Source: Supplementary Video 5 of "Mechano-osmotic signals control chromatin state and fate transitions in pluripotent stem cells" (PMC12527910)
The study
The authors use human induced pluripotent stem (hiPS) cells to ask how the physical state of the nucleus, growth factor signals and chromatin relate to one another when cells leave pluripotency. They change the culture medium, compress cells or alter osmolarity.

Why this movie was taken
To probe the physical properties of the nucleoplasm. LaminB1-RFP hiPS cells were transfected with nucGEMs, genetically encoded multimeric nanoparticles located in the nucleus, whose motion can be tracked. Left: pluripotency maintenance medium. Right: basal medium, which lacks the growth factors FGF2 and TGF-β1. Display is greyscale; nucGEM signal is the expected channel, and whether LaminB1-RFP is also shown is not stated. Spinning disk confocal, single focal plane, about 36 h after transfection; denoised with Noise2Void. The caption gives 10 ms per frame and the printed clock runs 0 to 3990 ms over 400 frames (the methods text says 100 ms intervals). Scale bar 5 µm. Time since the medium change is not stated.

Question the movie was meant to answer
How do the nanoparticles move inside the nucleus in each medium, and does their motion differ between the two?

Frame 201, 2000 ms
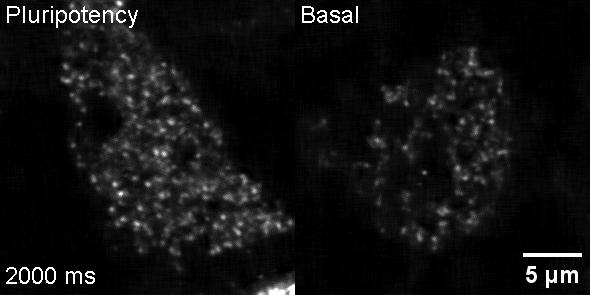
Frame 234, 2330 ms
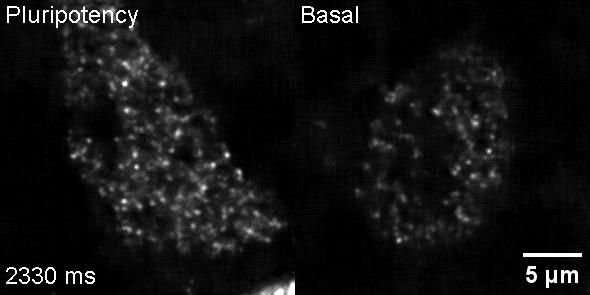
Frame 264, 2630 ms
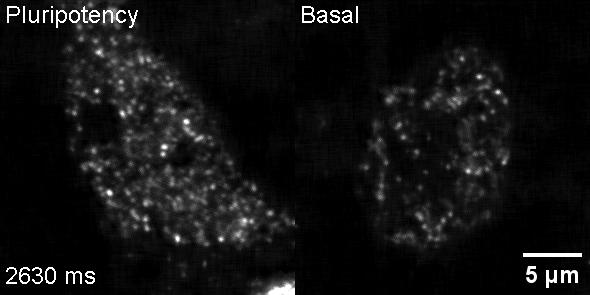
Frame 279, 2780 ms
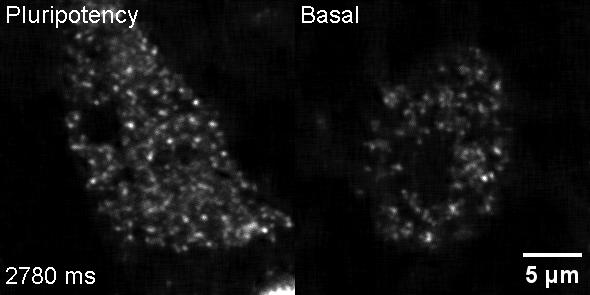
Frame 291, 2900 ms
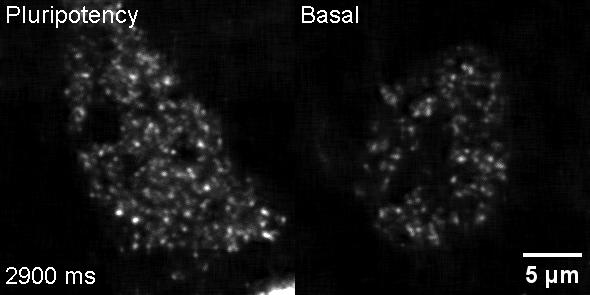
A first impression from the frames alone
A punctum stays almost still for about 0.8 s inside a body that excludes nearly all other nucGEMs. Seen: one punctum keeps the same core site, clear in frames 229 and 263, moving only about 0.2 µm while particles outside exchange within tens of milliseconds. Known: nucGEMs are reported to be excluded from nucleoli. Inference: the body may be a very viscous or meshed phase with rare entry and slow escape, so the excluded compartment has measurable internal mechanics. Alternatives are a cluster, a chromatin-bound particle, or a particle trapped in an envelope fold above or below the core.

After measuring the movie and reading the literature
Nanoparticle caged inside a nuclear body excluding others
In one nucleus, a single tracer nanoparticle stayed for about 0.8 seconds in a spot roughly half a micrometre wide, inside a body that keeps most other tracers out, apparently jittering within limits rather than creeping slowly through thick fluid.

What cannot be tested comes first: there are no raw frames, no nucleolar marker, no z-stack and no second nucGEM movie. Everything below concerns one particle in one basal nucleus.

NucGEMs are 40 nm self-assembling particles that fill the nucleoplasm and report how freely it lets large objects move. In the basal nucleus they are nearly seven times rarer inside a dark body of about 11 µm² than outside. Its look suggests a nucleolus; that is inference.

The punctum reported there is real. It shows faintly from frame 172, is followed from 190 to 273, and is gone soon after. In frames 190-270 exactly one peak lies at the site in 75 of 81 frames and never two. Its brightness is within the range of nucleoplasmic spots, so a single GEM is simplest. Signal persists there longer than at any nucleoplasmic pixel measured: lag-20 autocorrelation 0.67 against a maximum of 0.45.

'Almost still' needs care. Squared displacement is 0.028 µm² after one frame, 0.065 after five, then flat to sixty. The early rise is outside bootstrap error. Steady spreading in a viscous fluid would not flatten, so viscosity alone is disfavoured and bounded motion, a pocket, mesh or tether, is favoured. How fast the particle moves inside is poorly known. Extranuclear blobs that seem stationary jitter as much after denoising, though without the frame-correlated rise. Allowing such noise, mobility anywhere from about 0.2 to 2 µm²/s is acceptable on a 10 ms clock. Image correlation read lower values at the site than outside, but calibration shows it cannot measure caged particles. Rates fall tenfold if the 100 ms in Methods is right.

A fold of nucleoplasm dipping into the core would look similar in one plane, and dim detections between the core's border and the site in frames 3-56 leave a channel possible. Five shorter core tracks exist but have no null comparison, and without the punctum the core's signal decays much like nucleoplasm. The pluripotency hole was empty but unidentified, so no comparison of media follows.

The paper pools tracks across cells (Fig. 2i-k), and I found nothing there on nucleoli. Caging of inert particles by chromatin is known, as is size-dependent access of small probes to nucleoli. What is left is a single instance of a GEM resident in an excluding body; the original nucGEM preprint could not be checked. Raw frames, a nucleolar marker and z-stacks would settle it.

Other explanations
1. Particle in a nucleoplasmic fold or channel dipping into the core from above or below (about 23%). For: appears faintly first and vanishes over a few frames; dim detections in frames 3-56 lie between the core's upper border (y 163) and y 168, 0.4-0.8 µm from the site. Against: sharp spot, sigma 1.66 px, more than 1 µm from the core edge in plane. No z data, so not excluded.
2. Tethered to or bound on a flexible structure such as chromatin (about 18%). For: a harmonic well also fits the MSD; two preferred positions about 0.28 µm apart beat one (BIC 512 against 534, 22 switches), which could also be noise structure; localisation error may account for much of the spread. Against: frame-correlated motion remains; GEMs are designed as inert (established knowledge).
3. Purely viscous trapping (about 6%). Against: it predicts MSD that keeps growing, but it is flat from 5 to 60 frames after an early rise. A high viscosity combined with a cage is not excluded if noise is large.
4. Cluster, debris, autofluorescence or denoising artefact (about 3%). Against: appears and disappears, ordinary brightness, 77 detections. Rapid one-for-one replacement by successive particles is unlikely: 0 of 81 frames with two peaks.

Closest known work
Nearest opened: PMC535927 (passages): nuclear vimentin bodies and 100 nm beads move within corrals set by chromatin and sometimes hop. Same: caged inert particles in the nucleus. Differs: chromatin corrals, minutes, not inside an excluding body.
- PMC3471959 (opened, passages): micron-scale beads in nuclei are caged with plateauing MSD, and hop under force. Much larger probe; no excluding core in the passages read.
- PMC6679011 (opened, passages): nucleoli admit probes to about 150 kDa, with probe-size-dependent viscosity; ensemble FCS, no 40 nm particle.
- PMC12262588 (opened, passages): nucGEMs tracked at 100 Hz; no nucleolar residence in the passages read.
- PMC13419497 (opened, passages): nuclear GEMs and nucleolus size in yeast, measured separately.
- PMC11245105 (opened, passages): 50 nm GEMs; cites the original nucGEM preprint (Szoradi 2021), which my search did not return, so it is unchecked.
Left as new: one example of a 40 nm GEM residing, with bounded motion, inside a GEM-excluding nuclear body.

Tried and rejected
- My first claim that mobility in the pocket equals the nucleoplasm's: withdrawn. Noise limited to 0.06 µm had made slow D look ten times worse; with noise to 0.10 µm the range is 0.2-2 µm²/s.
- Image correlation at the site (0.27) and core (0.53 against 1.5): went against fast motion, but calibration shows it cannot measure caged particles.
- Fixed blobs as localisation control: jitter as large as or larger than the punctum's plateau; limits any cage size.
- Linked nucleoplasm tracks as a control: not done, dense spots exchange identity.
- Slow dwell as a property of the whole core: not supported; without the punctum, lag-20 autocorrelation is 0.091 against 0.078 in nucleoplasm.
- First core mask crossed the nucleoplasm edge (0.14 spots per µm²); tighter mask 0.09.
- Small pluripotency holes as controls: surrounding light leaks in (34 and 143 frames with spots).
- Amplitude flicker as z-motion: uncorrelated (acf 0.07, CV 0.50), and blobs flicker too (CV 0.26-0.73).

